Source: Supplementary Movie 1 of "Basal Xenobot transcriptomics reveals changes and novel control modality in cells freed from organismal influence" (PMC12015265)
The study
The authors make basal Xenobots, round tissue constructs that self-assemble from ectodermal explants (animal caps) cut from stage 9 wild-type Xenopus laevis embryos, with nothing added. They compare gene expression in mature day 7 Xenobots with that in age-matched embryos, and film behaviour before, during and after a sound stimulus.

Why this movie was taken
It is a control for the vibration experiments, using one day 1 Xenobot, at a stage before its cells have differentiated into multiciliated cells. It is about the size and mass of a day 7 Xenobot. It was placed at the centre of a 60 mm dish with an agarose-coated bottom and 0.75X MMR medium, on top of a speaker. Plain light imaging through a dissection microscope; no fluorescent marker. Single panel; no clock or scale bar is visible in the first and last frames. One frame was taken every 2 s, played at 30 frames per second, so 1 s of movie is 1 min: 10 min before, 10 min during and 10 min after a 300 Hz vibration.

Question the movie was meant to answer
Does the position or motion of a day 1 Xenobot differ between the periods before, during and after vibration, and could vibration displace it passively?

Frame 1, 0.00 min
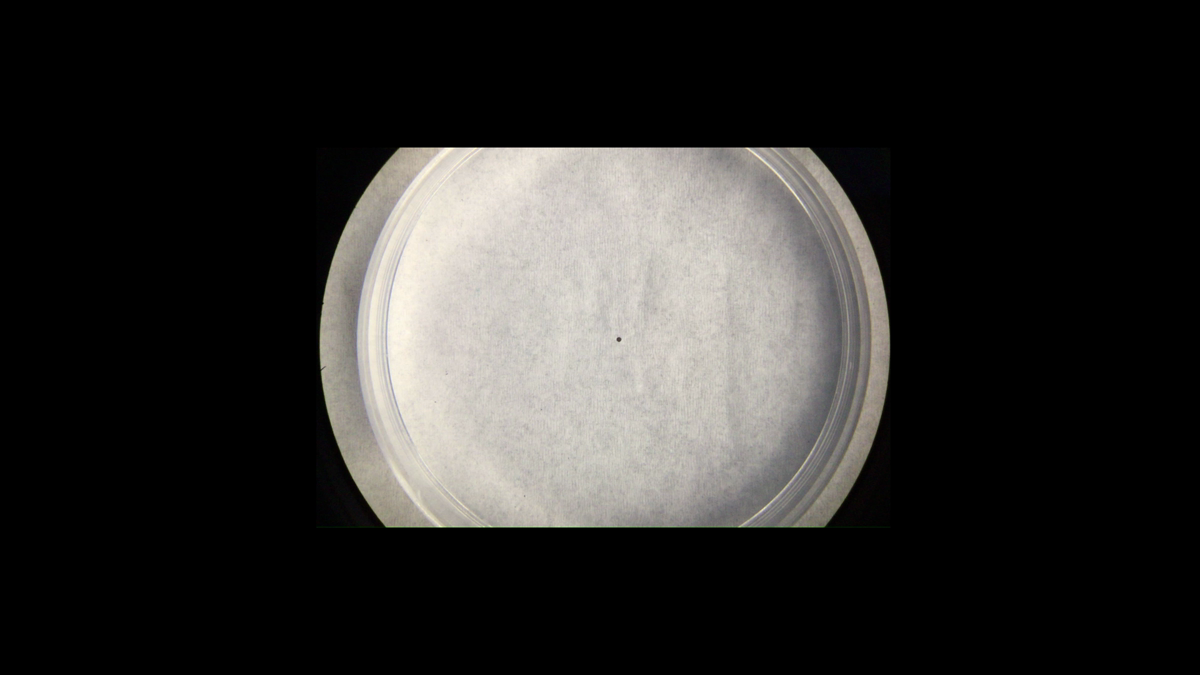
The day 1 Xenobot is a ball of embryonic ectoderm: animal cap cells cut from a stage 9 blastula, which heal, adhere through cadherins and round up without any added scaffold or signal. The single dark, compact body near the middle of the dish is this tissue, probably opaque because of yolk platelets and the pigment of animal-pole cells. Judged against the 60 mm dish, it is roughly half a millimetre or slightly more across, so individual cells cannot be resolved.

In older Xenobots, as in tadpole epidermis, multiciliated cells carry many motile cilia whose dynein-driven, coordinated beating pushes fluid along the surface and propels the whole construct. At day 1, according to the background, these cells have not yet differentiated, so the tissue should have no engine for swimming. Its yolk-laden cells are denser than the medium, so it probably rests on the agarose, which limits sticking.

The 300 Hz vibration therefore tests physics more than behaviour: whether shaking or induced flow can carry a body of mature size and mass. The recording starts in the quiet baseline, with the Xenobot intact and alone. One frame cannot show whether it is still; its present place is the reference for any later drift.

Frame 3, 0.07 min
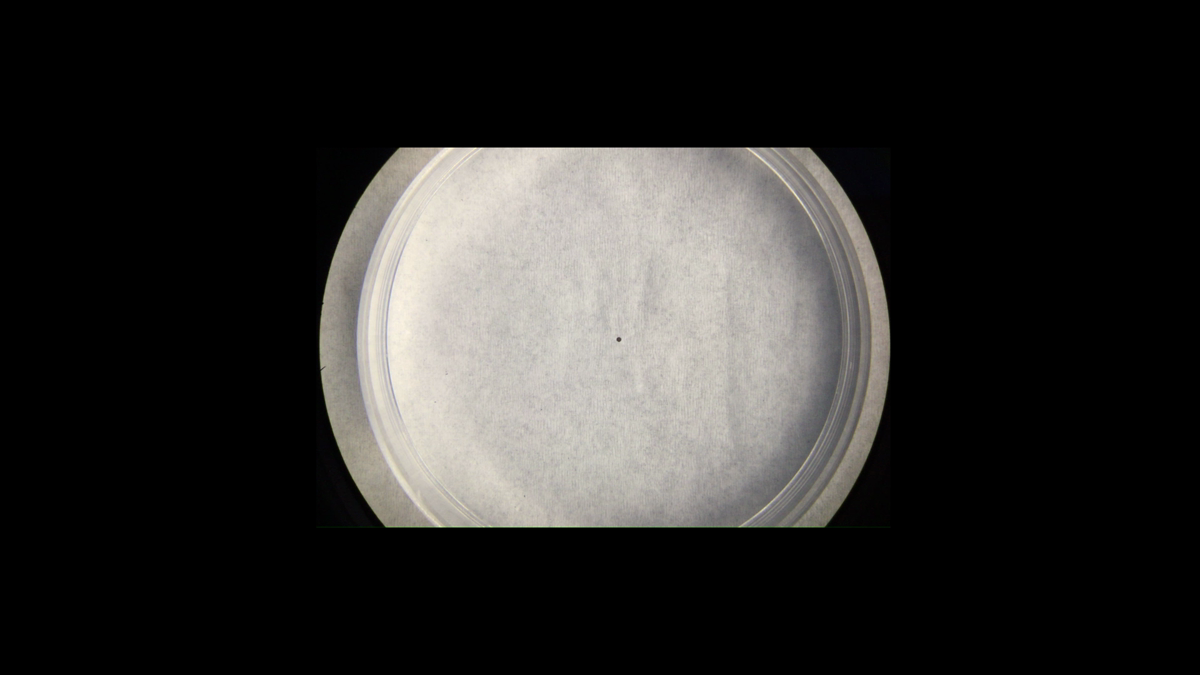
The Xenobot stays where it was over these first 4 s of the quiet baseline, holding its place in the dish to within about a hundredth of a millimetre, with the same compact outline. This fits an ectodermal ball that has no ciliary propulsion yet and is probably held on the agarose by its own weight. It also suggests that no strong residual current from handling is carrying it.

The evidence is still limited. In the day 7 recording of the same study, a ciliated Xenobot swims at about 20 micrometres per second before vibration, so even an active one would cover less than a tenth of a millimetre here, a shift that is hard to see by eye. Slower drift, or rotation of the uniformly dark body, would go unseen over so short a time.

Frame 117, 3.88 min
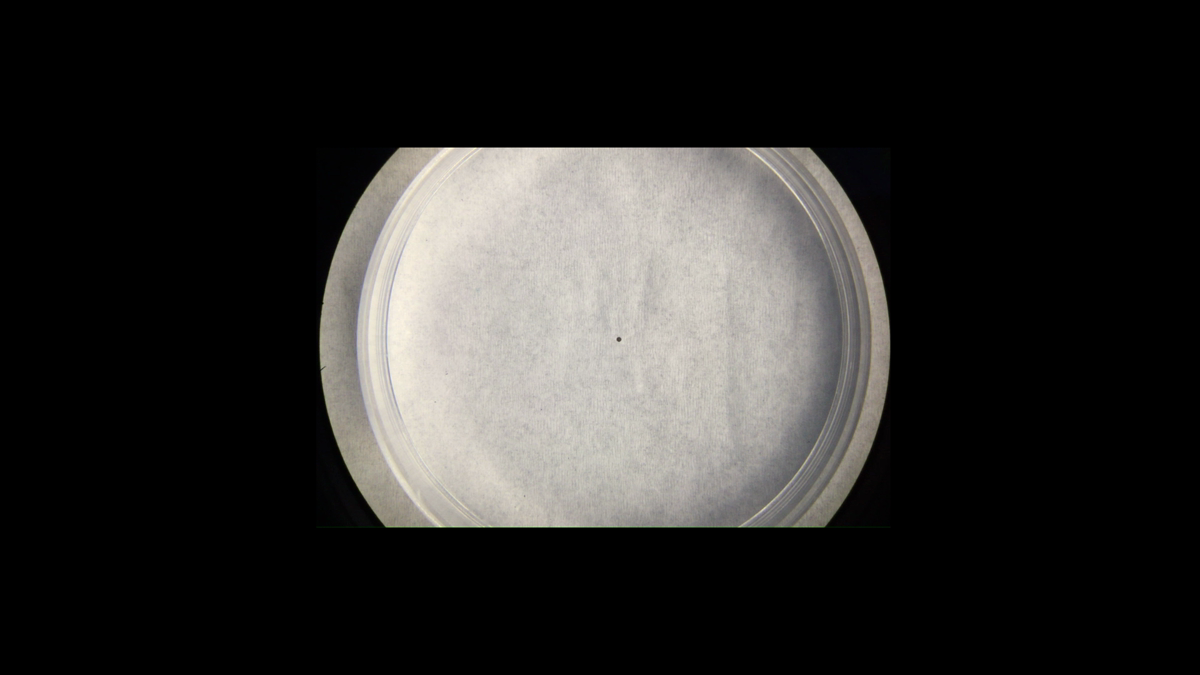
The Xenobot does not swim during nearly four minutes of quiet baseline, but it is not perfectly still: the ball creeps by roughly 10 micrometres relative to the dish, about 2 to 3 micrometres per minute, far less than its own diameter. The creep is too slow to see by eye, and the ball appears to hold its place. The swimming day 7 Xenobot of the same study, at about 20 micrometres per second, would have travelled a path of nearly 5 mm in this time.

This is what an ectodermal ball without working multiciliated cells should do. The slow creep is probably the ball settling or rolling slightly on the agarose, or a weak current, rather than self-driven travel. The lack of swimming does not itself prove that cilia are absent, since weak or uncoordinated beating, or adhesion to the agarose, could look similar, and spinning in place would go unseen. Convection and background vibration are too weak to carry the tissue far, so the baseline remains usable for judging displacement once the 300 Hz stimulus starts.

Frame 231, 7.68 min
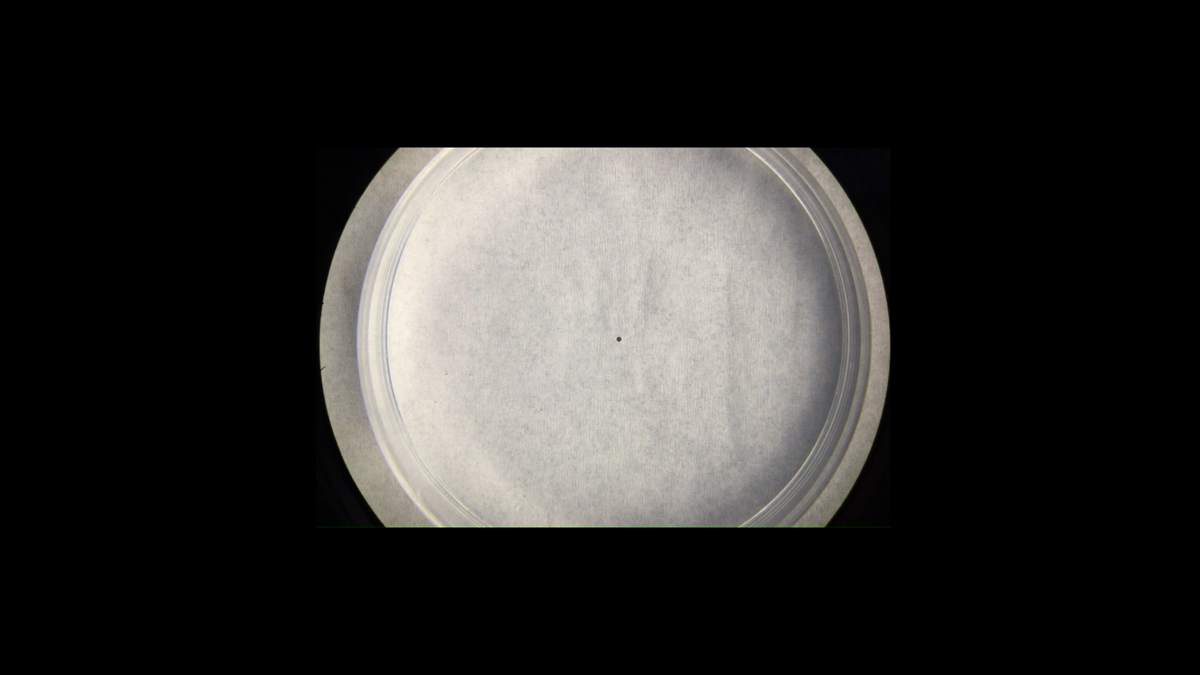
The Xenobot still shows no swimming nearly eight minutes into the quiet baseline and keeps its compact, round outline, but its slow creep has continued: the ball now lies about 20 micrometres from its starting place, a mean rate just under 3 micrometres per minute. That is several hundred times slower than the swimming day 7 Xenobot of the same study. The rate is within the range reported for crawling embryonic cells, but active traction is unlikely because ectodermal cells have little to grip on agarose. A passive settling or slight roll of the ball under its own weight is the more probable cause.

The tissue also shows no visible elongation or loss of large pieces, so it appears to stay cohesive, probably through cadherin junctions, although a few minutes is short for a shape change. The vibration has not yet begun by the stated schedule, so this creep cannot be an effect of it and must be kept apart from any later displacement.

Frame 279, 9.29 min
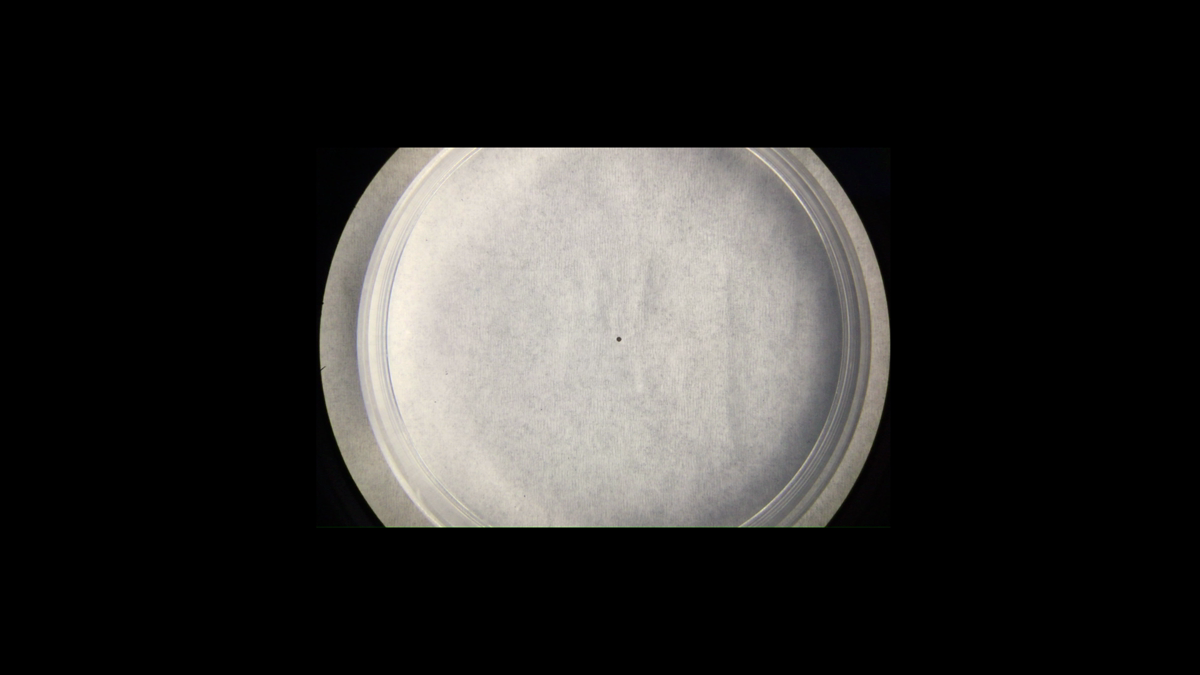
The Xenobot comes to rest as the quiet baseline nears its scheduled end: the slow creep of the earlier minutes levels off at a little over 20 micrometres, and the ball keeps its outline. The levelling off fits a ball that has settled on the agarose, and the tissue shows no late start to swimming. The creep stopped before the stimulus, so it is unlikely to be mistaken later for an effect of the sound.

This stillness does not mean the cells are inactive. Animal cap cells at this age are probably still dividing, rearranging and taking on epidermal fates, but those processes act within the ball and need not move it as a whole. With about 40 s left before the stated start of the 300 Hz stimulus, a lasting displacement soon after onset would point to passive transport by shaking or flow, rather than to motion already under way.

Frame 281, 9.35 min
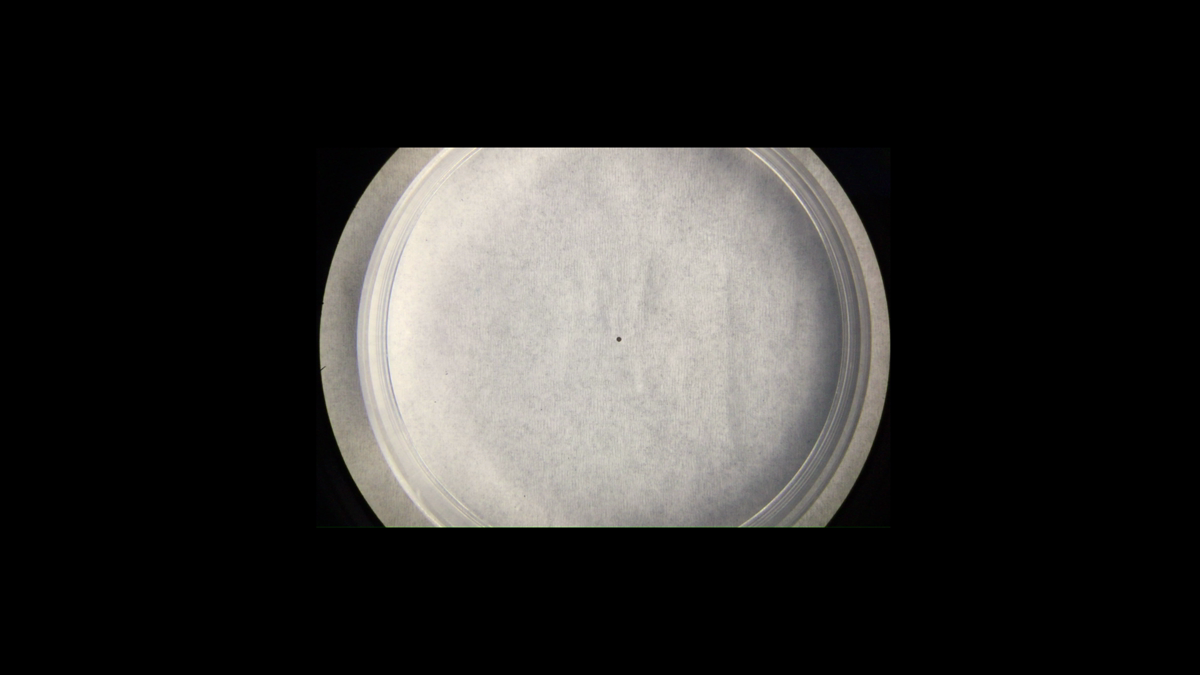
The Xenobot did not visibly change over these 4 s: the ectodermal ball keeps its place to within about a hundredth of a millimetre, with the same compact outline, still in the quiet baseline by the stated schedule. The ciliated day 7 Xenobot of the same study, swimming at about 20 micrometres per second, would have moved roughly 80 micrometres. This short interval therefore argues against swimming at this moment, though not against slower motion or spinning in place.

The result adds little beyond agreeing with a tissue that has no working ciliary drive and probably rests on the agarose under its own weight. It does not yet bear on whether 300 Hz vibration can displace the tissue.

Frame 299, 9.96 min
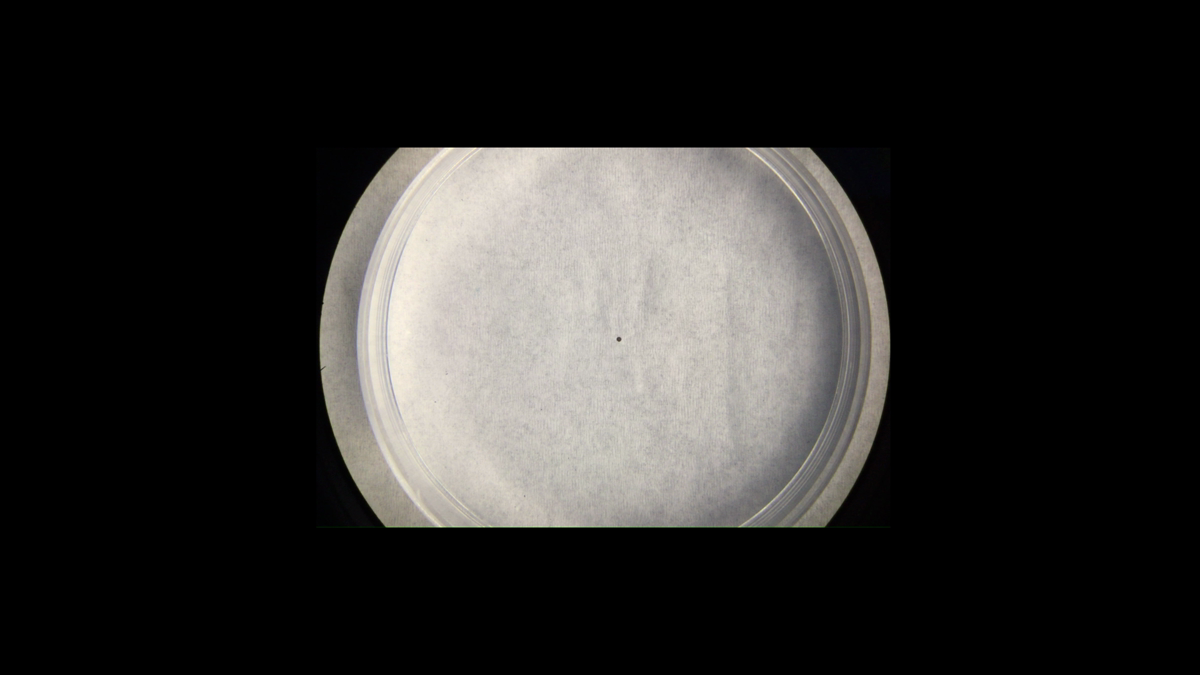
The Xenobot ends its quiet baseline at rest, holding its place and compact outline over the last 37 s. Over almost ten minutes its net shift is only about 23 micrometres, nearly all of it slow creep that ended before these last two minutes. The undifferentiated ectoderm therefore shows no swimming and no travel under way before the stimulus, which is due within seconds by the stated schedule.

This resting position is now the reference for the 300 Hz test. Back-and-forth shaking should largely cancel over each cycle of about 3 ms; it is too fast to follow at one frame every 2 s and could appear only as blur. A lasting displacement would need a net push, such as steady streaming in the medium or uneven sliding on the agarose. If either is strong enough, this tissue, without ciliary propulsion, should be carried along passively; if not, it should stay here.

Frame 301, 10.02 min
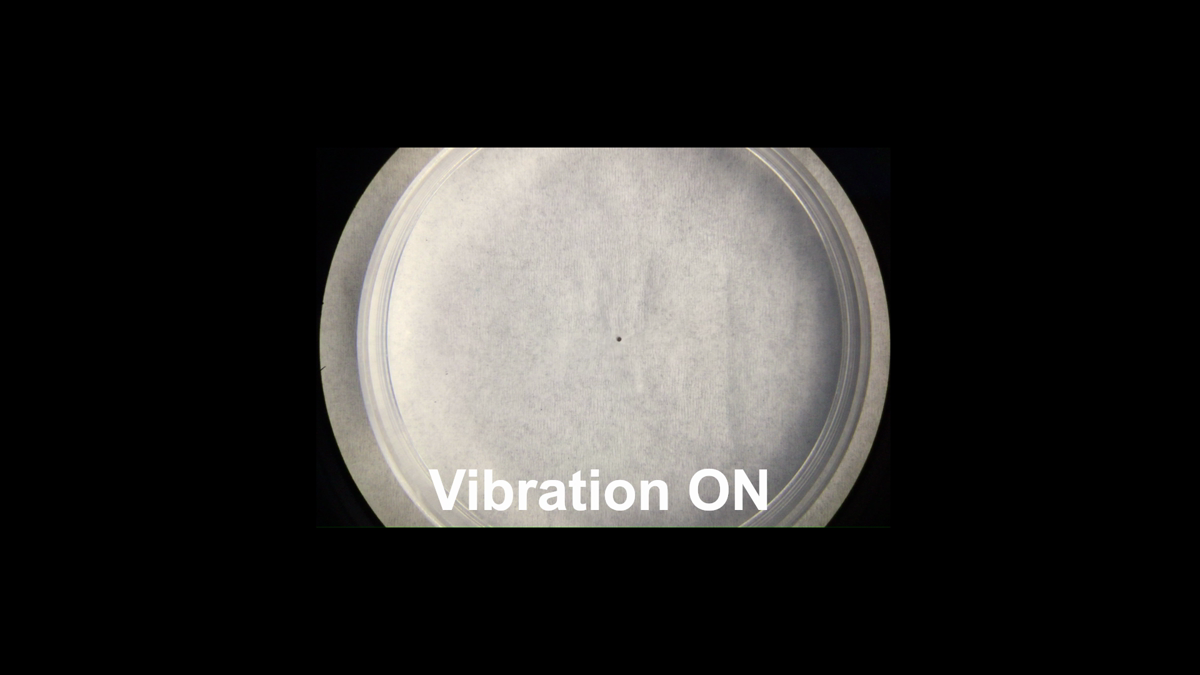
The 300 Hz stimulus has just begun, as the caption shows, and its signature appears at once: the Xenobot's outline smears on one side into a paler fringe roughly 0.2 mm across, while the dark body of the ball stays at its resting place. Fine detail in the dish around the ball also softens by about 15 per cent, whereas the rim of the microscope field stays equally sharp. The vibration is therefore reaching the dish and medium, rather than shaking the whole view.

The fringe is not a shape change or a cell response, because it appears between two successive frames together with the background softening. Part of it may be true shaking of the tissue, but a swing this large at 300 Hz would need accelerations of well over ten g, so ripples on the medium that bend the light are probably the main cause.

The tissue receives no visible kick that carries it away. Its weight, drag from the medium and contact with the agarose probably make each push cancel within the same cycle. Steady streaming or slow creep would need longer to show, so passive transport remains open.

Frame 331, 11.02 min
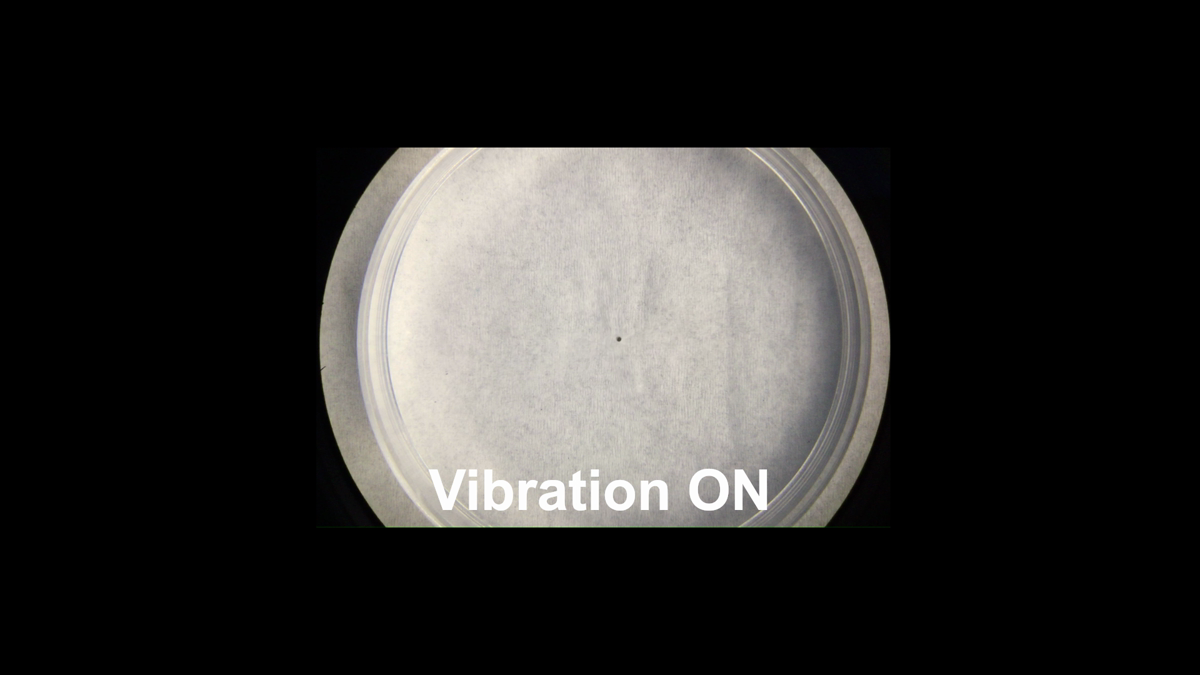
The Xenobot is not carried away by the first minute of 300 Hz vibration: the dark body of the ball stays within about 0.02 mm of its resting place. About 18,000 cycles have passed, so any net slip averages below about 1 nanometre per cycle, or roughly a third of a micrometre per second. Any steady streaming is therefore too weak to move this tissue visibly, probably because its weight and contact with the agarose hold it against the slow flow near the bottom. Slower creep is still possible over the remaining nine minutes.

The paler fringe along one side of the ball persists unchanged, as does the softening of detail around it. A steady blur that neither grows nor fades is what a continuing mechanical stimulus should give, and it is not a progressive change of the tissue.

The lack of travel does not show that the cells fail to sense vibration. Mechanosensitive channels or the cytoskeleton could respond, but without working cilia such a response would have no obvious way to become swimming.

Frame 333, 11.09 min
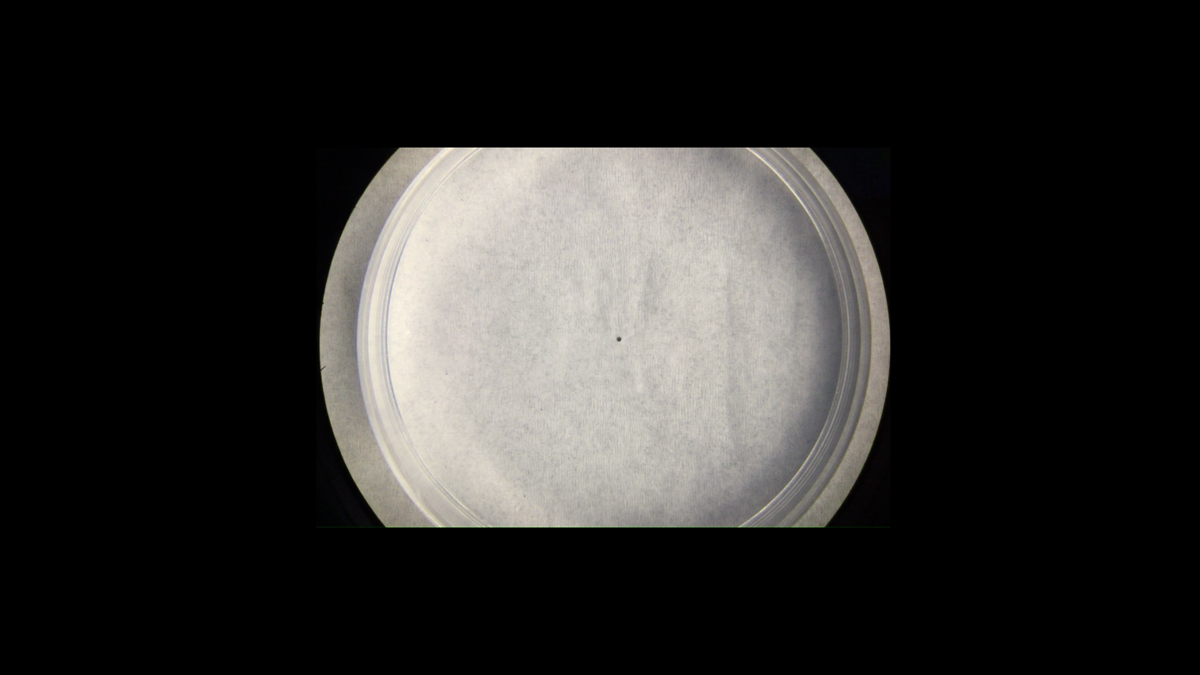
The Xenobot did not visibly move over these 4 s: the ectodermal ball keeps its resting place as the "Vibration ON" caption disappears. The stimulus has not stopped with the caption, because the paler fringe along one side of the ball and the softened detail around it remain exactly as they were while the caption was shown. The blur therefore serves as a direct sign, independent of the caption, that the speaker is still running.

The tissue shows no drift under this continuing vibration. The result remains consistent with a body that has no ciliary drive and is probably held on the agarose by its weight. Slow passive creep over the remaining minutes is still untested.

